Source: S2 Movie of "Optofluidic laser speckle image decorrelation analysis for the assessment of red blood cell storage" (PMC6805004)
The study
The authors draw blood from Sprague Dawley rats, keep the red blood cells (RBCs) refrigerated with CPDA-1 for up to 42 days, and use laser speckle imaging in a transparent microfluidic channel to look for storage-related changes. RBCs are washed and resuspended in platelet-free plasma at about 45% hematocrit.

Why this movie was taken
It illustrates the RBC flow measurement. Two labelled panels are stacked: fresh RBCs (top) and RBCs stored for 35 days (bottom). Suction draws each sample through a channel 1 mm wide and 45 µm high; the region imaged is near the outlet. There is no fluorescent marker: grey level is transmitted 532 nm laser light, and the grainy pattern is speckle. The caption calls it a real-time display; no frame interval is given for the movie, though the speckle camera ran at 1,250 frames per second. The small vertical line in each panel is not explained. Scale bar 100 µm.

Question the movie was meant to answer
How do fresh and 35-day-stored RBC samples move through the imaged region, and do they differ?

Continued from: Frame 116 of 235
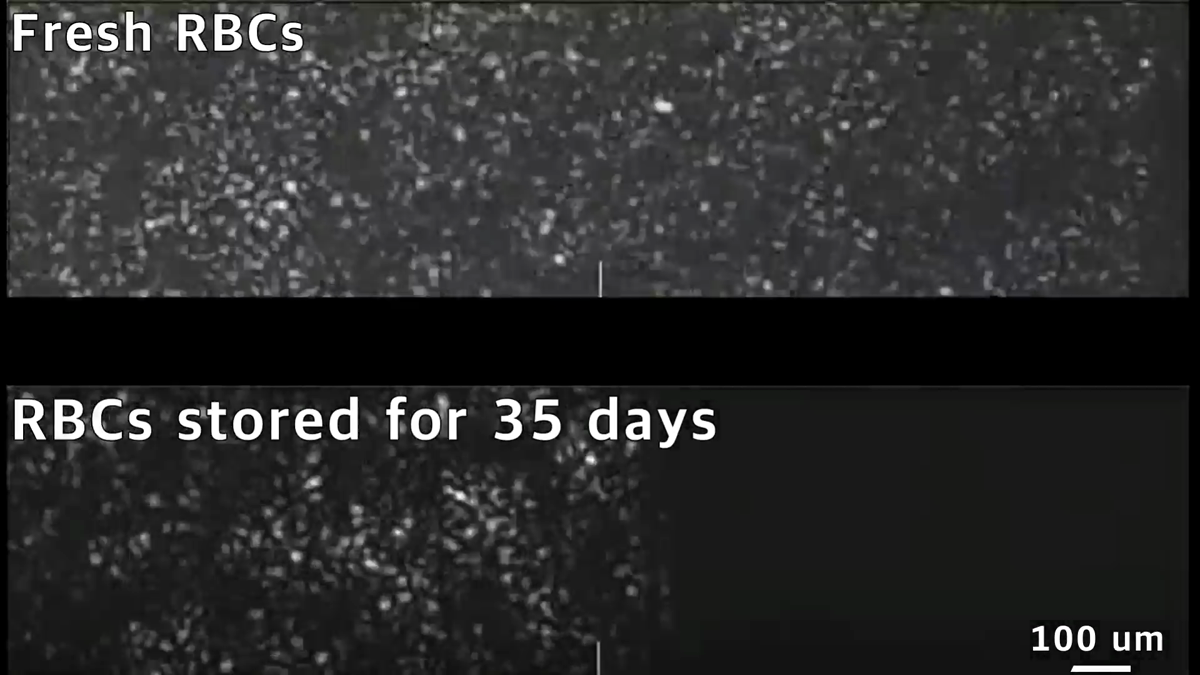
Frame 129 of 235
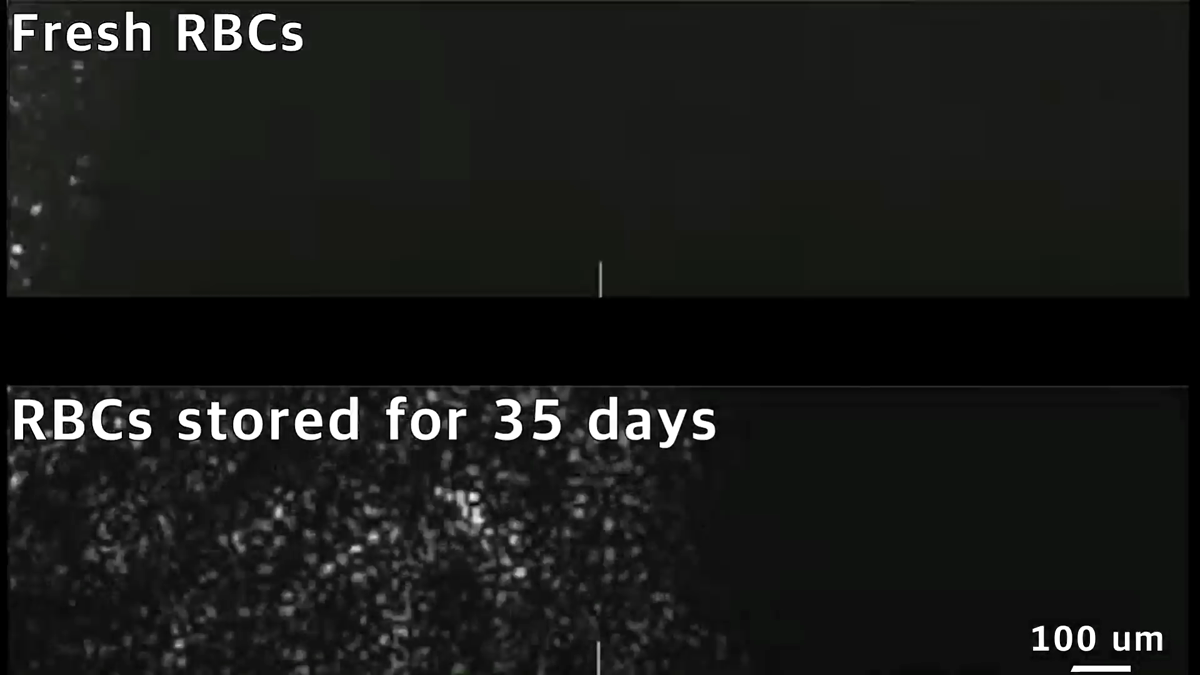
The stored red cells keep creeping forward, while the fresh cells' apparent disappearance is almost certainly a restart of their recording, not a flow event. The fresh picture holds still from about frame 117 to 123, then nearly 2 mm of suspension is gone in a single frame, leaving a band only about 110 µm deep at the entry side, which reaches about 150 µm by frame 129. Washout or backflow at that speed would be over a hundred times the earlier pace of about 15 µm per frame, and no retreating edge is seen. The fine noise that fills the fresh panel just afterwards and then fades also has a different texture from cell speckle. The held picture means the fresh cells' flow is not recorded for those frames; it does not mean they stopped.

The stored front advances by roughly 50 to 90 µm, close to or slightly below its earlier pace, so its flow resistance or drive has probably not changed much. From here the two front positions no longer give a fresh lead; only their paces can be compared. The earlier contrast stands: the fresh cells nearly crossed the imaged stretch while the stored cells reached just past its middle.

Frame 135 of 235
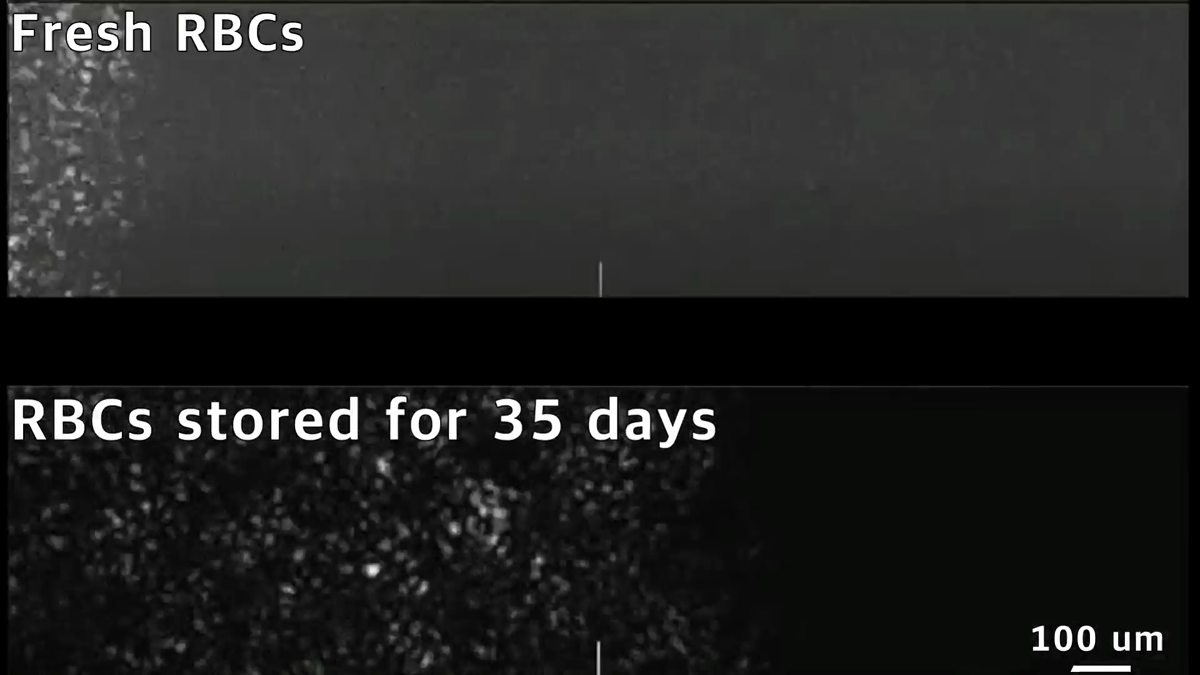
The fresh red cells are advancing into cell-free channel again, and their recording is now shown to have restarted: the last image of this interval repeats the movie's first fresh image grain for grain. Moving cells never recreate the same speckle, so from here the fresh panel is a replay, not a second measurement. The few images before it have no match in the first pass, so they show the fresh cells slightly earlier than the movie's opening. In them the band grows from about 150 to 230 µm deep, close to the later fresh pace, although part of the gain may be faint leading cells becoming visible as the panel brightens.

The stored cells continue their first pass without a reset, gaining roughly 30 to 50 µm, as expected from their earlier pace. Their suspension therefore shows no sign of jamming or speeding up, consistent with steadily higher flow resistance or weaker drive.

Over six frames, with light also changing, the stored gain alone is too small to refine its pace. Its grains rearrange, as expected for moving cells.

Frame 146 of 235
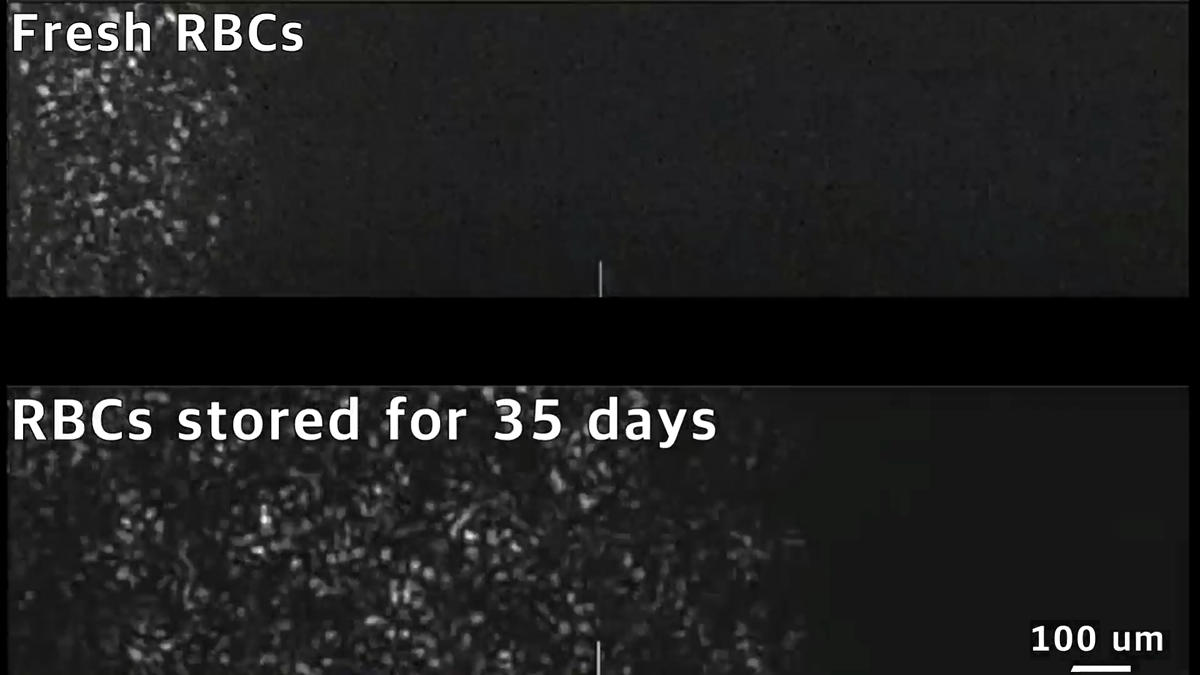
Both red cell populations are still being drawn forward, the fresh cells again farther. The fresh front advances by roughly 160 to 190 µm, mostly in the second half of the interval, while the stored front gains about 100 to 150 µm and now lies some 300 to 350 µm past its marker line. About 165 µm and 90 µm were expected from their earlier paces.

The fresh images replay the first pass grain for grain, so they add no independent support for faster fresh flow. The stored cells are still on their first pass, and their steady creep is new evidence. Their gain is somewhat large here, but since frame 116 they have averaged about 8 µm per frame, as before. Even with over a millimetre of this stretch filled, they do not clearly slow, so plugging by stiff or clumped cells is unlikely so far. A uniformly more resistant suspension, or weaker suction, fits better.

Midway, grains thin in both samples and return almost at once, too quickly and too jointly to be cell loss; dimming and compression probably explain it.

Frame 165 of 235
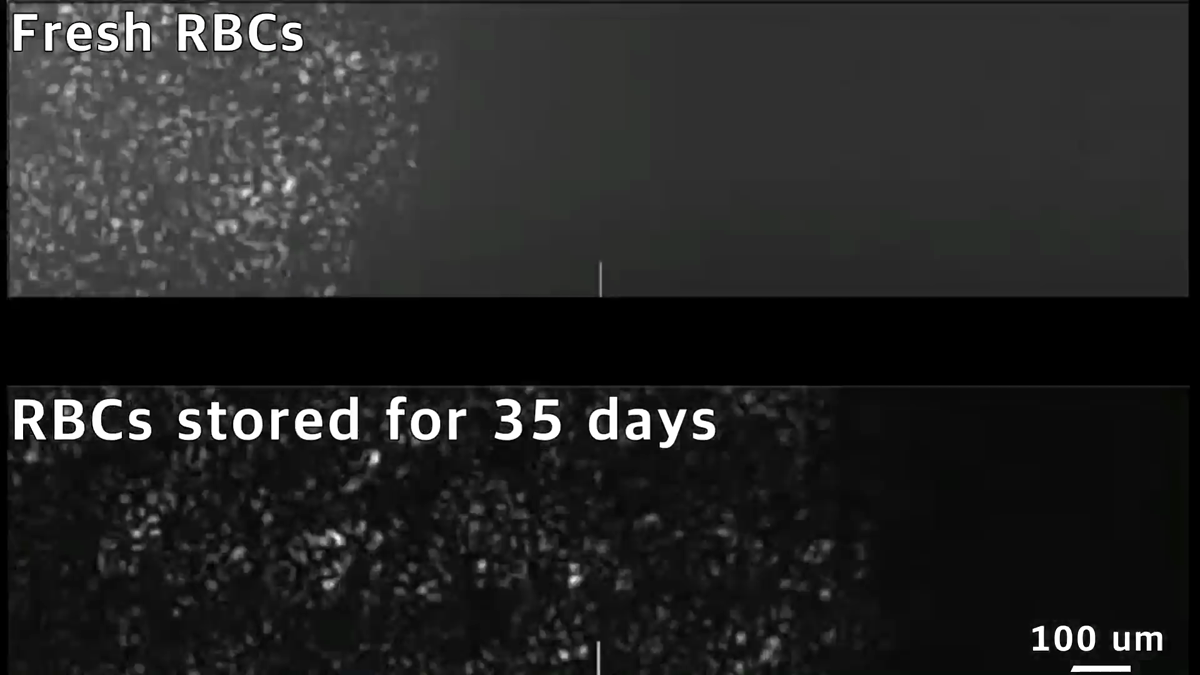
The fresh red cells again cover roughly twice the distance of the stored ones. Over these 19 frames the fresh front advances by roughly 200 µm on its lagging side and 320 µm on its leading side, while the stored front creeps on by about 120 to 150 µm, to some 450 µm past its marker line. Both gains match the earlier paces.

The fresh front slants again, one side leading by more than 100 µm, because these are the same images as in the first pass: the speckle grains, as well as the slant, match those at frame 33. They add no second test of the fresh cells.

The stored cells' steady first pass is the new evidence. It still fits a uniformly more viscous suspension of stiffened cells, or weaker drive, better than progressive clogging. Their grains look patchier, but the cell-free channel darkens too, so this does not show cell loss or clumping.

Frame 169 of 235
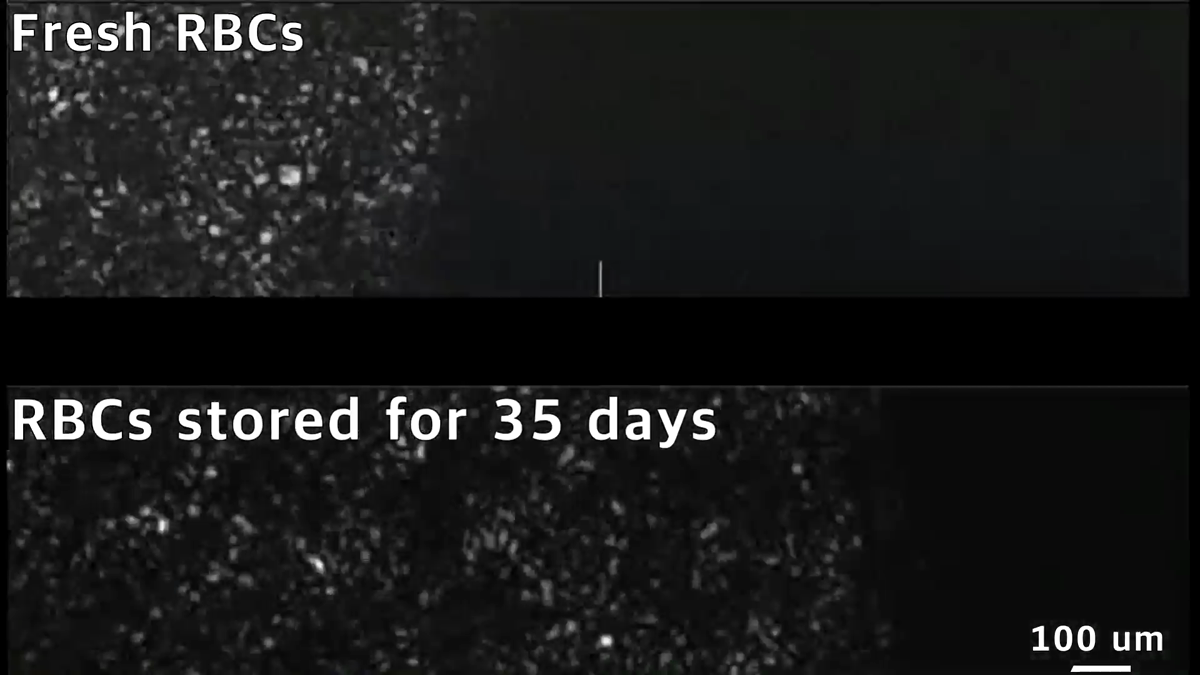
Both red cell populations are still being drawn forward, with the fresh cells again covering more ground. Over these four frames the fresh front gains roughly 70 to 90 µm and stays slanted, while the stored front gains about 20 to 40 µm, to some 480 µm past its marker line. At the earlier paces, about 60 µm and 30 µm were expected. The fresh images repeat those of the first pass, so they are not new evidence of faster flow.

The stored cells' grains rearrange at every step although their front creeps only a few micrometres each time. In other work, speckle from flowing rat blood changes within milliseconds [PMC6848072], so slow creep is enough to scramble it between video images. The rearrangement therefore shows that the stored cells are moving, but not whether they slide and turn past one another or travel together as a plug.

The fresh grains thin as the cell-free channel dims, so this does not show cell loss. The one unusually bright patch among them also appeared in the same image of the first pass and is not evidence of clumping.

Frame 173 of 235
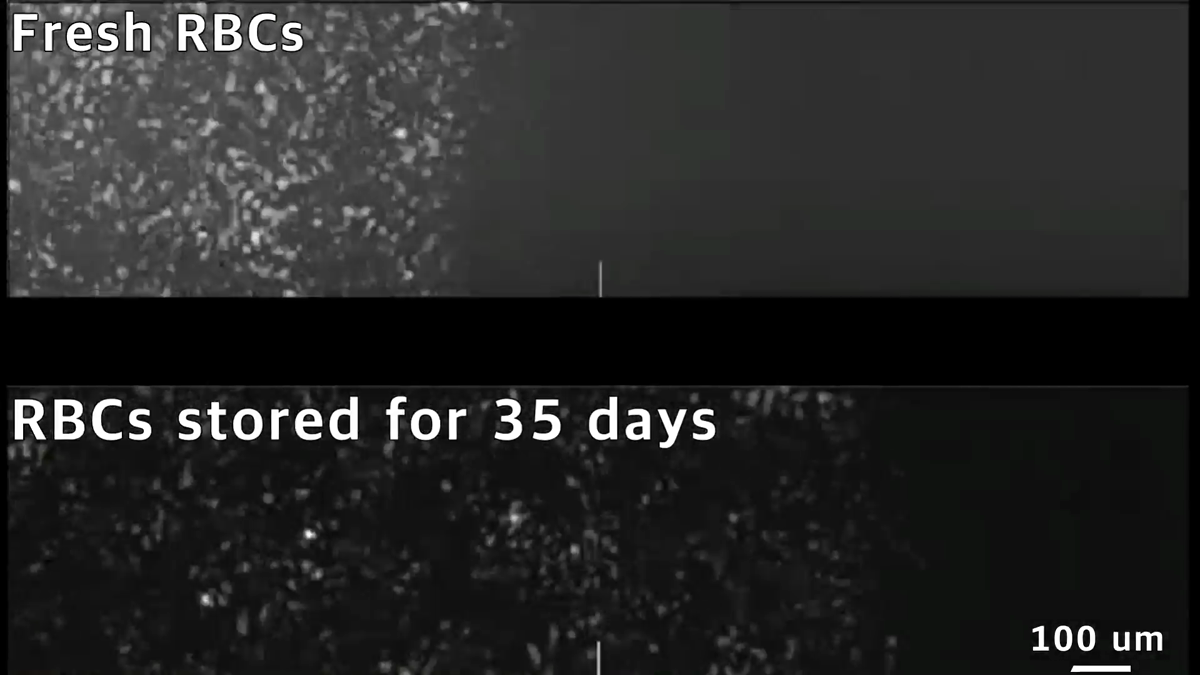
Both red cell populations are still being drawn forward, and the fresh cells again gain more. The fresh front advances by roughly 30 to 50 µm on its leading side and about 80 µm on its lagging side, so its slant shrinks exactly as in the first pass, whose images these repeat. This is not a second test of the fresh cells.

The stored front gains at most about 20 to 30 µm, compatible with its earlier pace but too little to confirm it over four frames. Both grain patterns hold still for two frames, then change together, so the pause reflects repeated video images, not stalled cells.

The stored grains then thin within a frame or two while the front stays in place, too abruptly for cell loss. Faster motion could blur speckle, but the front does not speed up; changing contrast or compression is likelier.

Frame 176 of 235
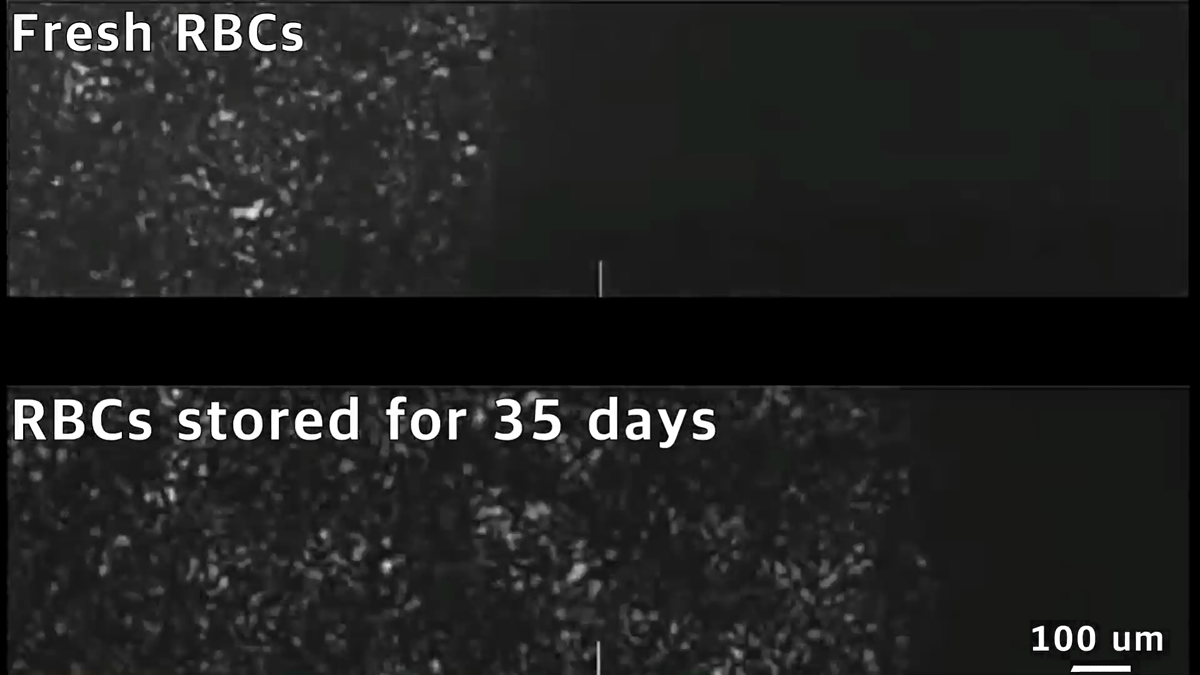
Both red cell populations are still being drawn forward. The stored front reappears about 90 to 110 µm farther on, some 550 µm past its marker line, against about 25 µm expected. Most of that jump is probably faint leading cells becoming visible again rather than a surge, because the edge had been dim and seemingly still just before. The fresh front gains only about 10 to 40 µm and is now nearly straight. Changes of visibility dominate these three frames, so they do not separate the samples.

The stored grains return across the whole filled stretch in one step, confirming that their recent thinning was not cell loss. They return while the cell-free channel is no brighter, so dimming alone does not explain the thinning; contrast or compression probably contributes. The stored pattern then rearranges again, so the suspension is still moving and not locked in place. The fresh grains thin abruptly as their panel dims, which likewise says nothing about cell number.

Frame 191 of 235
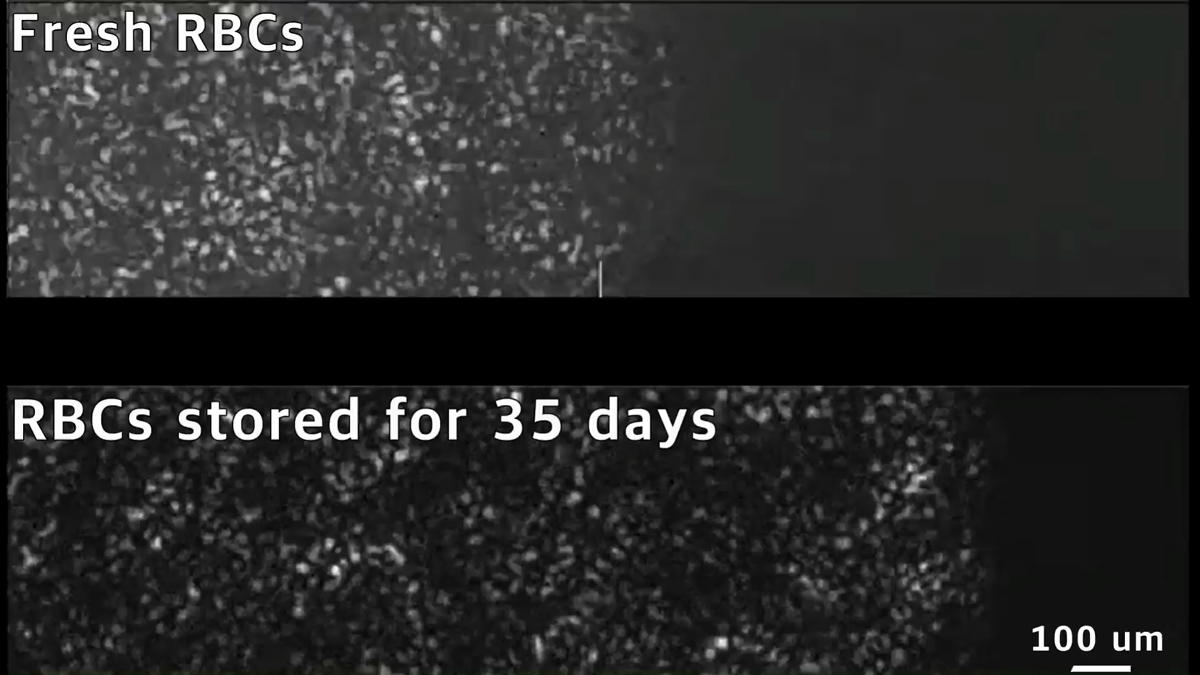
The fresh red cells again advance at more than twice the pace of the stored ones. Over these 15 frames the fresh front gains roughly 250 to 310 µm and crosses its marker line, while the stored front gains about 100 µm, to some 660 µm past its own. About 225 µm and 115 µm were expected from the earlier paces.

The fresh cells cross the line near frame 187. That is as many frames after their replay rejoined the opening image as they needed in the first pass, about 53. These are the same images, so they add no second test of fresh-cell flow.

The stored cells still show no abrupt slowing with about 1.7 mm of channel filled, which again argues against plugging. A uniformly more resistant suspension of stiffened cells remains plausible, but weaker suction would look the same. Their grains thin midway and return densely while the front keeps advancing, so this reflects changing speckle contrast or compression rather than cell loss.

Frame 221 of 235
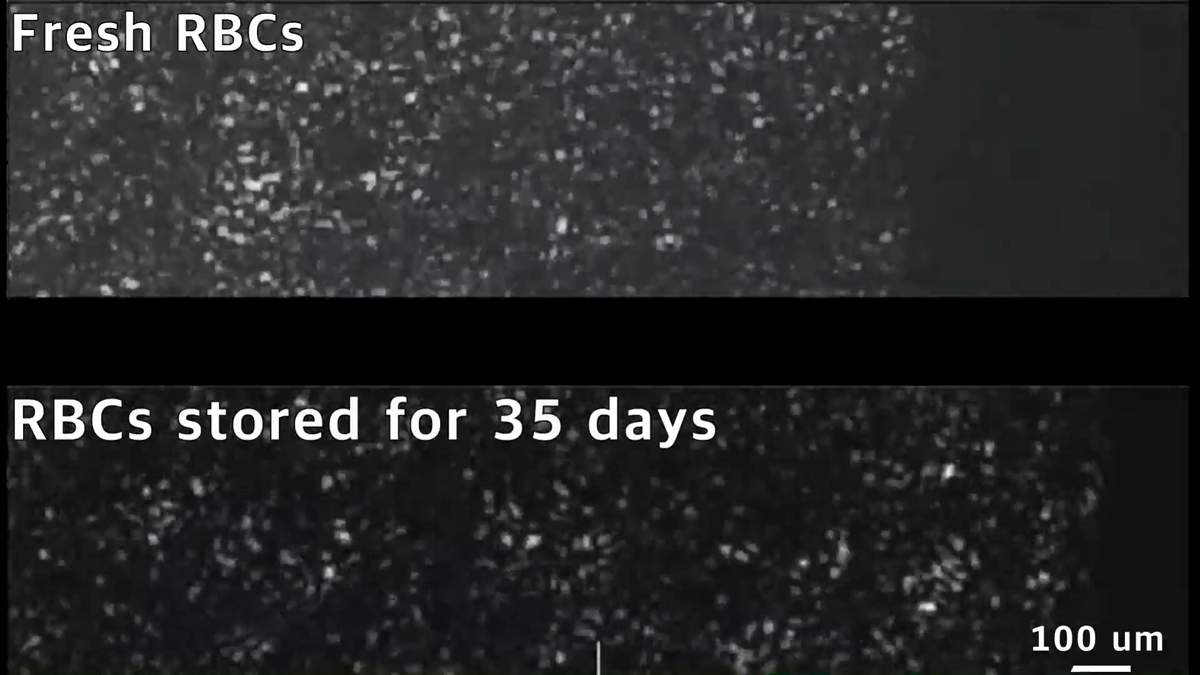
The fresh red cells again travel about twice as far as the stored ones. The fresh front gains roughly 400 to 450 µm, to just over 500 µm past its marker line, replaying the first pass, so it adds no new test. The stored front, still on its first pass, gains about 200 µm, to some 860 µm past its line, against about 240 µm expected from its pace of 8 µm per frame. It hardly advances at first, when its grains are also sparse, then makes up most of the distance, so that lag was brief or only apparent. With nearly 1.9 mm filled there is still no arrest, but the stored cells may be easing slightly. That would fit resistance that grows gently as more of the channel fills, or falling suction, in addition to a more resistant suspension of stiffened cells.

Denser, brighter patches recur at nearly fixed places in both samples while the fronts move on and the grains inside them change. Clumps carried by flow would have moved downstream, so uneven laser light is likelier, although cells stuck to the wall could contribute.

